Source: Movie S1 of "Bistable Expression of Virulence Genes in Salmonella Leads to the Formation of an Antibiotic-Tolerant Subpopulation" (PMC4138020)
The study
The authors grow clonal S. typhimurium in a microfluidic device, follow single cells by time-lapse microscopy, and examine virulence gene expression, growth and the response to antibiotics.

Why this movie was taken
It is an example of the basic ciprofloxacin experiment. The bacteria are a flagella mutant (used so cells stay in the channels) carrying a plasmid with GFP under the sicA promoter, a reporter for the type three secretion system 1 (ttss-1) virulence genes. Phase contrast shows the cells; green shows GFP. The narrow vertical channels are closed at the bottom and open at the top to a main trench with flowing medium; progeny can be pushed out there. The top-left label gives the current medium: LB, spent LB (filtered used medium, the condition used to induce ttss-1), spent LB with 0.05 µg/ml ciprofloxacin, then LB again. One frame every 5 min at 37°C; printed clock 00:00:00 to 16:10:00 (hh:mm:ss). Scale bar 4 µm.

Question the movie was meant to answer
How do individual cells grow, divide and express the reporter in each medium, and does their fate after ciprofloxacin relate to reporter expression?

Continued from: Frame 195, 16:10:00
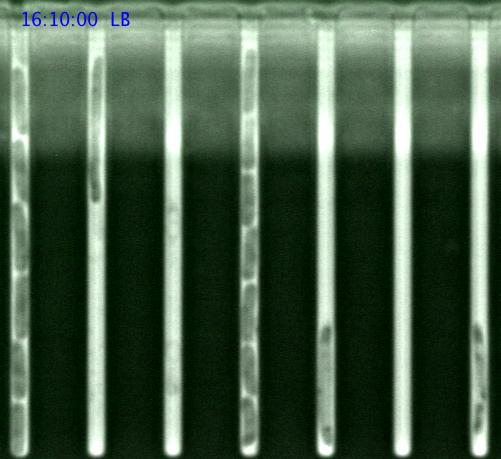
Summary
Single-file *Salmonella* lineages retain cells at each channel's closed end and lose progeny to flow. In LB, non-expressing cells doubled in about 23–30 min. The third channel's ttss-1-positive lineage nearly stopped around 01:10, then resumed growing by 02:20; its divisions outpaced elongation, leaving short cells. Spent LB, from 02:40, slowed all growth and shortened cells. The third lineage faded, while GFP appeared near the closed ends of the first and fourth channels by 03:55. Under ciprofloxacin (by 04:50 to 07:10), most non-expressing cells elongated without dividing, probably through SOS inhibition of FtsZ, and from about 06:50 some vanished leaving residue, probably by lysis. The two positive lineages divided until about 05:50, then nearly stopped as short, bright cells. Back in LB, from 07:15, these lineages were regrowing and dividing by 08:05, and had faded to near background by 10:25, probably through dilution with reduced sicA expression. No retained filament was seen to divide; another probably lysed between 07:30 and 07:35, and the rest shrank or became clumped, probably dead, hours later.

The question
The movie answers the growth and expression part clearly and the fate part only partly. Frames from 00:50–01:40 and 05:50 link high reporter to short, slow-growing cells, although expressing cells did resume growth by 02:20. Spent LB induced only a minority. After ciprofloxacin, the frames at 08:05, 10:25 and 16:10 show that both sustained survivors descend from lineages expressing ttss-1 during exposure, whereas the remaining non-expressing filaments never recover. Not every positive cell is seen to recover: one bright rod in the first channel barely grows before being pushed out by 09:45. Slow growth probably protects, but expression and growth are coupled here, so cause is unresolved. Only two lineages survive, their cells are related, and several filaments leave before their fate is known. In the same paper's Movie S2, descendants of a recovered positive lineage filament and fail to recover after a second exposure, which fits tolerance rather than resistance.

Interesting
1. The third channel's lineage expressed strongly in LB, faded before the drug, filamented and probably lysed (01:40, 05:50, 08:05). Tolerance may depend on current state, not ancestry. Confidence is low, with one lineage. Test: compare survival of recently reverted and never-expressing cells, matched for growth rate.

2. Expressing cells become nearly round because division outpaces elongation (00:50, 05:50). Slowing after committing to division could explain this, or ttss-1 may alter size control. The shape change is clear; its cause is not. Test: track FtsZ and replisomes alongside GFP, with and without ttss-1 genes.

3. Non-expressing filaments fail in two ways. Some vanish within 5 min, leaving residue (07:00, 07:25, 08:05). Two others stop elongating by about 07:25 but become visibly clumped only around 12:30–14:35, so intact appearance would overestimate survival. The delay is clear; when death occurs is uncertain. Test: add membrane-integrity and membrane-potential dyes with an SOS reporter.

